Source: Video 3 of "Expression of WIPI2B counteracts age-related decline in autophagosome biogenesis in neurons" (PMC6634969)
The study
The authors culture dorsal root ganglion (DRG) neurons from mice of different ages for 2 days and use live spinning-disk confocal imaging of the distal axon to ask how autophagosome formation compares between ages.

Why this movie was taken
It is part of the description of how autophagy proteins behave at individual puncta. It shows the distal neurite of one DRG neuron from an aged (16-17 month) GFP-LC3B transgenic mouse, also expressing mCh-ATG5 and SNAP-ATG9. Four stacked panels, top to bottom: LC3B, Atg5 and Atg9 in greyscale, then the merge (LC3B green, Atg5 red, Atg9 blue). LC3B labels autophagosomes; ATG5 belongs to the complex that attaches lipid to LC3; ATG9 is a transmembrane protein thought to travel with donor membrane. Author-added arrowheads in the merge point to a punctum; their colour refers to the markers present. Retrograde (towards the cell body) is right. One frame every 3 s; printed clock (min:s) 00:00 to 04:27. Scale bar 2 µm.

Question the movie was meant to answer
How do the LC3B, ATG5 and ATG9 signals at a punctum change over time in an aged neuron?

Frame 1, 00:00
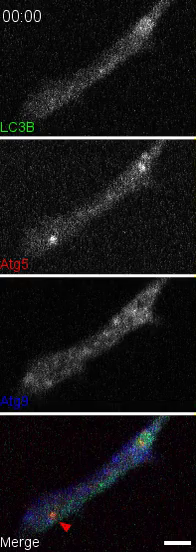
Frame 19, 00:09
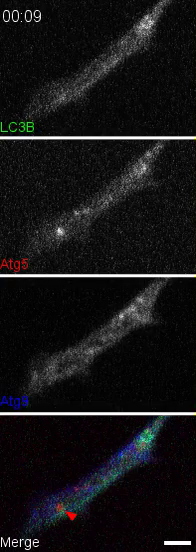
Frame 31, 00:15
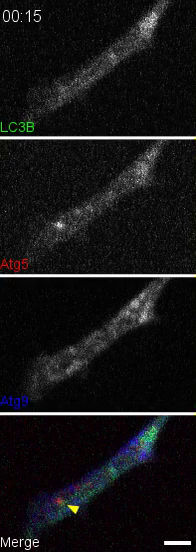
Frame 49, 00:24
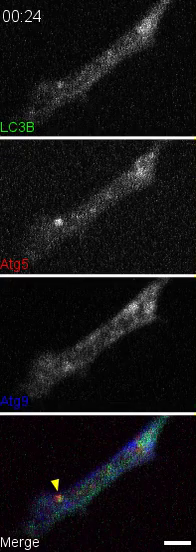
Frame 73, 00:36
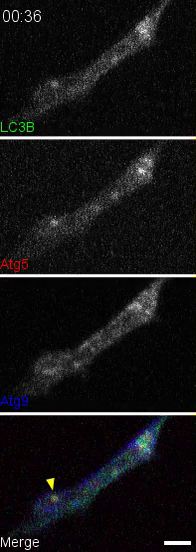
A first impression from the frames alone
ATG5 repeatedly compacts and disperses in the swelling while the marked site in the same axon completes one ATG5-to-LC3B sequence. Seen: ATG5 in the swelling is focal at 00:00, weak at 00:15, focal at 00:36, multifocal at 00:48-01:03, bright around 01:45-02:00, compact at 02:27, spread at 02:33, compact at 02:57, and later weaker and spread. LC3B beside it stays raised throughout, with no matching stepwise gain. The marked site meanwhile gains LC3B and loses ATG5 in about 90 s. Established: at a productive site ATG5 is expected to stay for a limited time and then leave. Inference: the swelling may hold repeated unproductive assembly, several asynchronous sites, ATG5 on an organelle that is already LC3B-positive (including non-canonical conjugation to a single membrane), or one object moving through focus. Productive and non-progressing behaviour a few micrometres apart in one cytoplasm would argue for a local cause, not a cell-wide conjugation defect.

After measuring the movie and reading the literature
ATG5 spot flickers beside a normal autophagosome site
In one aged nerve fibre, one to three faint, moving spots of the autophagy protein ATG5 last about three minutes beside raised LC3B and dim clearly only once before fading, so the repeated gathering and dispersing that was first described is only partly there, while a marked site in the same fibre loses its ATG5 within about 90 seconds.

The first reader described ATG5 repeatedly gathering and dispersing in the upper swelling of an aged axon beside steady LC3B, while a marked site completed a normal sequence.

What speaks against it comes first. The gather-disperse-gather episode named at 2:27-2:57 is absent (54, 53, 61). The overall spread of spot brightness is no larger than a constant spot plus noise (p=0.23). One plane without a z-stack cannot rule out movement through focus, and no marker identifies the membrane.

What is seen: ATG5 foci are real, above noise in 57 of 90 time points, 20, 28 and 9 per third. In the first three minutes 24 of 62 time points hold two or three spots, against none expected, so the swelling is not one object compacting. Brightness changes slowly (autocorrelation 0.42, 0 of 100 simulations as high). One dip, at 15-33 s, passes (0 of 100), but only marginally with a shorter window (p=0.05); the 72-87 s dip does not pass. After 183 s the foci fade. LC3B in the swelling stays flat, and spot brightness is unrelated to total ATG5. The marked site loses ATG5 in about 90 s with the same tracker.

Among the two other ATG5 movies, one repeats. In Video 6 the authors' stalled spot wanes at about 114 s and recovers by 228 s, outside all 40 simulations, with no bleaching and no LC3B. Video 4 shows no exceptional dip once bleaching is removed.

The best reading is a few slow or non-progressing ATG5 sites that move and overlap; the cause is untested. Release and rejoining at one site is possible but rests on one dip here and one in Video 6. The ATG5 sits about 0.4 micrometres from the LC3B maximum, so single-membrane conjugation has no positive support.

The source paper already states the wider inference: stalled and productive sites share one tip, suggesting a highly localised defect. Its 'stalled' needs at least five minutes, which this focus does not reach. Figure 3F shows this movie without following the swelling; Figures 2, 4 and 5 and the Figure 5 supplement do not show it. The nearest other opened paper has ATG13 cycling on mitochondria under ivermectin. What might be new is only that ATG5 at a stalled-type site can dim and return, at about 15%.

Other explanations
1. Several asynchronous sites each completing a normal sequence (about 0.2): multiple spots fit; no LC3B step seen, but a small gain could hide in the bright patch.
2. One object moving through focus (about 0.15 as the main cause): single plane; LC3B and ATG9 focality at the spot do not dip with it (r=-0.03 and 0.17), which argues against whole-swelling defocus, not against one spot moving.
3. True repeated recruitment and release at one site (about 0.15, raised after the added test): Video 6 0/40 and the one dip here fit; but only 1 dip passes here, overall spread is not exceptional, Video 4 does not show it.
4. ATG5 on a pre-existing LC3B-positive organelle, or single-membrane conjugation (about 0.05): LC3B at the focus is mostly 1.1-2.3 times swelling mean, but the focus is a median 430 nm from the LC3B maximum; no lysosome marker, so untested.
5. Pure camera noise: rejected for the foci and for the first dip; sufficient for the 2:27-2:57 cycle.
(Some overlap, so the figures are shares of main cause, approximate.)

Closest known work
PMC6634969 (source, opened): same neurons, age and markers, stalled and productive sites in one tip, local defect proposed; left over is only that a non-progressing ATG5 focus can dim and return. PMC8143212 (opened by passages): ATG13 joins and leaves one mitochondrion repeatedly in ivermectin mitophagy, single peak in nonselective autophagy; same idea, different protein, stimulus and cell type, clearer cycles. PMC6739445 and PMC5813257 (search results only, not opened): ivermectin mitophagy; ATG16L1 WD40 in single-membrane LC3 lipidation.

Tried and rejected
Region mean, peak and CV: ATG5 CV varies about 8%, no periodicity. Bulk recruitment as cause of flicker: r=0.04. Shared defocus: not supported by LC3B or ATG9 focality. My first statement that the dimming is mostly noise was too strong: the re-tracking simulations and Video 6 show slow change beyond noise, though not the named series of cycles. Undetrended Video 4 looked significant, but is confounded by bleaching and its dips vanish on detrending. Limits: the tracker always takes a maximum (floor about 30) and may jump between spots; the scan window was chosen by me and a shorter one gives p=0.05; simulations are 25-100 runs; panel registration rests on whole-cell correlation. Literature searches gave nothing closer.

